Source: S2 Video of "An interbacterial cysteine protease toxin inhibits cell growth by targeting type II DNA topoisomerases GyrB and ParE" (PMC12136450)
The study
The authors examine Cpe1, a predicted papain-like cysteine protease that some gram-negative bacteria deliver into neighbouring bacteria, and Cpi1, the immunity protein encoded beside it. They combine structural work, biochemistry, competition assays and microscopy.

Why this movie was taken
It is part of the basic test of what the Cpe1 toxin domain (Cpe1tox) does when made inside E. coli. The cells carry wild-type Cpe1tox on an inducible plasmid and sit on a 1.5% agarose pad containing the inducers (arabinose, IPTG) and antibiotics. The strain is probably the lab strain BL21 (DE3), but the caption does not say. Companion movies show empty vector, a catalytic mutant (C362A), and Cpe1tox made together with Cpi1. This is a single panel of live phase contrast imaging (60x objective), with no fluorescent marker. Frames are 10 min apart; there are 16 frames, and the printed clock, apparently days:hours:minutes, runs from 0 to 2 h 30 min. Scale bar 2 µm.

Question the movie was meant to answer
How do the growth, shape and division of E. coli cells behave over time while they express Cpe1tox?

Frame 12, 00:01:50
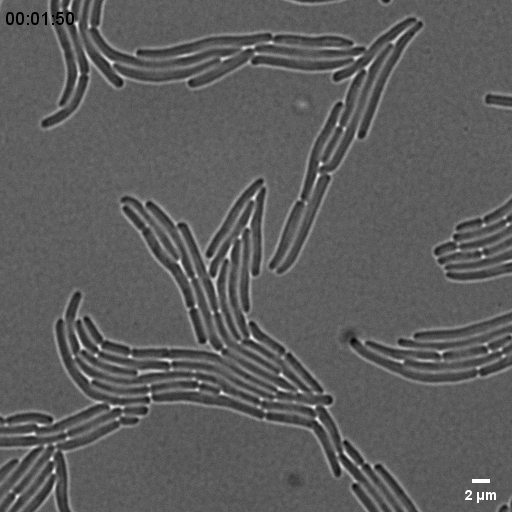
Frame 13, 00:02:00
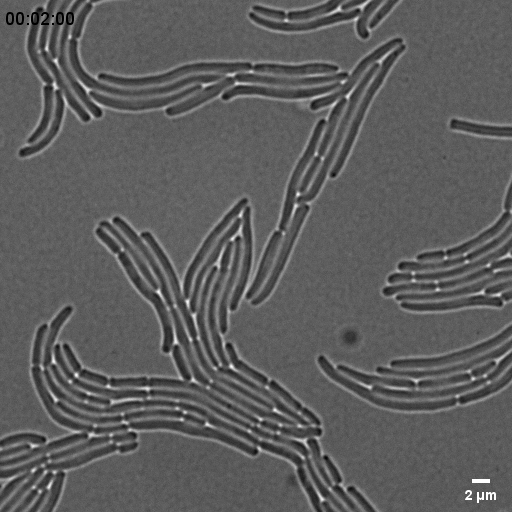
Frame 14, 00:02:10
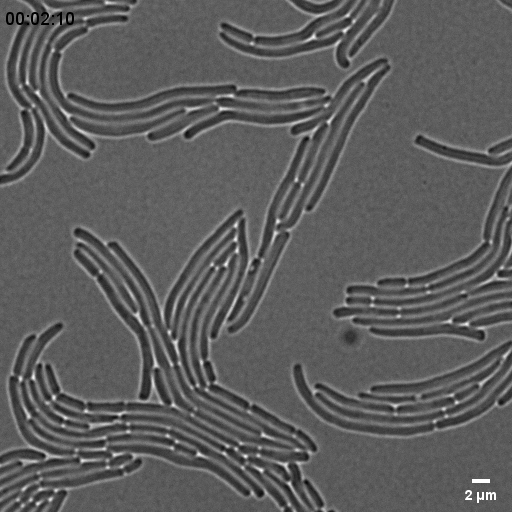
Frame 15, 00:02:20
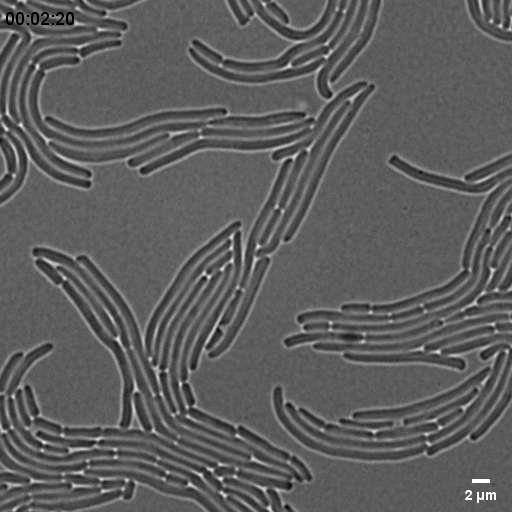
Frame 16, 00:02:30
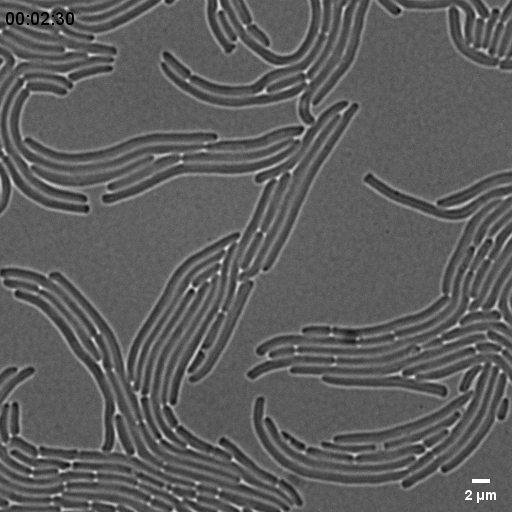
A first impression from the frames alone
A filament grows at nearly the uninduced rate without dividing, while nearby cells complete septa. Seen: the trimmed rod goes from about 10 to 22 µm in 40 min, a doubling time near 35 min against about 30 min at the start, at even width. Other rods still septate at 140-150 min. Established: SOS-induced SulA blocks FtsZ generally, and B strains such as BL21 lack Lon, which normally degrades SulA. Inference: if the strain is BL21, strong uniform SOS should not leave so many septa forming, so the phenotype looks more like failed chromosome separation than a global SOS block. Such growth also implies transcription and translation remain largely intact in this cell, limiting which targets are plausible.

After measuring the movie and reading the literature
One poisoned bacterium lengthens without dividing
One of five hand-traced E. coli rods making the Cpe1 toxin doubled its length in about 36 minutes without visibly dividing, but other rods grew more slowly, and the movie cannot tell a DNA-damage block from failed chromosome separation.

The tests that would settle the cause, an SOS reporter with a sulA deletion, a DNA stain, a Z-ring marker and toxin level per cell, cannot be run on this phase movie. What can be tested is whether the rod grows without dividing and whether its neighbours behave likewise.

The rod does. It is the outer left arm of the V, trimmed at both ends by frame 13. It goes from 10.3 to 22.4 µm in 40 min, doubling in 36 min (32-40), with no complete gap, though a pinch at its bend is not excluded. Early cells doubled in about 28-30 min in the toxin movie and 37 min by field area in the C362A control. No control rate was available late, so the small slowing cannot be laid to the toxin.

It is 1 of 5 rods traced. The leaf's outer rod doubled in 44 min. A free-ended rod lengthened 8% in 40 min and a cluster-edge rod doubled in about 99 min; the fifth was measured over 10 min only. Near-normal growth is therefore a property of this rod, not of the field. Dose or crowding could explain the spread.

Nearby septation is partly confirmed: one clear new septum at 120-140 min, about 13 µm away, and one or two candidates at 140-150 min. Junctions per cell area stay flat, while all three controls about double and show no such filaments in the frames viewed. Total junctions still rise, so division is reduced rather than absent.

The paper already states continued elongation with less proliferation, shows unsegregated DNA in elongated cells, and reports lost Z-rings (S8 Fig not supplied). Failed chromosome separation is supported by the paper, not by this movie. Working gene expression is a fair inference for this rod, and the tested transcription proteins are not cleaved in vitro; it does not extend to the slow rods.

The argument against SOS does not hold. ParE-modifying Fic toxins in E. coli produce central nucleoids, filaments and SOS together (PMC7479194), and residual divisions follow a DNA-synthesis block (PMC7376268). I found no SOS test in the source. Growth without division is also known from FtsZ-deprived filaments (PMC5061873).

What is left as possibly new is the spread of elongation rates, on four rods in one field.

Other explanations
1. SOS/SulA contributes to the block. About 0.5; untested here. For: ParE-modifying Fic toxins in E. coli give filaments with central nucleoids together with raised RecA (PMC7479194). BL21 (DE3) is named for toxicity assays and protein production, but the time-lapse Methods do not restate it; Lon loss in B strains is established knowledge. Against: some septa still form, but that is 1 clear event plus 1-2 candidates and cells may differ in dose; divisions near completion can finish, even rise briefly, after a DNA-synthesis block (PMC7376268). Also against: novobiocin lowers recA in S. aureus (PMC4023603, abstract only), a different species and a drug.
2. Direct cleavage of FtsZ: about 0.05. Crosslinked but not cleaved under several conditions. Unknown further targets remain possible, since cleavage-resistant GyrB/ParE do not rescue.
3. Low toxin in the long-growing rod: about 0.15. It does not divide, so it seems affected, but dose is not visible.
4. Two rods in line read as one: about 0.1. Smooth length steps of 2.3-3.8 µm argue against; the bend is the weak point.
5. Crowding explains the slow rods: about 0.25. The slowest has a free lower end.

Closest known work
Nearest: PMC12136450 (source, opened): continued elongation, unsegregated DNA, lost Z-rings. Left as new: only the rate for one rod and a spread among a few rods.
PMC7479194 (opened, passages): ParE-modifying Fic toxins in E. coli give filaments, central nucleoids and SOS. Same target and shape; AMPylation instead of cleavage, and no live elongation rate in the passages read. It weakens the 'segregation rather than SOS' contrast.
PMC5061873 (opened, passages): FtsZ-deprived E. coli filaments grow largely unaffected for at least six mass doublings. Same growth without division; different cause.
PMC7376268 (opened, passages): blocking DNA synthesis first raises residual divisions, then stops division. Different treatment and strains.
PMC4023603 (abstract only, not opened): novobiocin lowers recA and the SOS response in S. aureus.

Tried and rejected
First took the rod to be the leaf's outer rod; it does not lose both ends. The smoothed trace cut corners at frame 16 and let end gaps in (interior maxima 126, 155, 98 and 103 in frames 13-16), so hand traces were used. Automatic tip refinement failed in some frames: contiguous span 6.4 µm in frame 12 and 9.6 µm in frame 11 for the free-ended rod; where it worked in frames 13-16 it gave 12.6 to 13.2 µm, agreeing with little growth. Segmentation found many small fragments in the empty-vector movie, so its early rate was not used. Late control rates were not measured because cells were packed. My first version called both rods of the pair nearly stalled; that is withdrawn for the partner rod, whose change is within error.

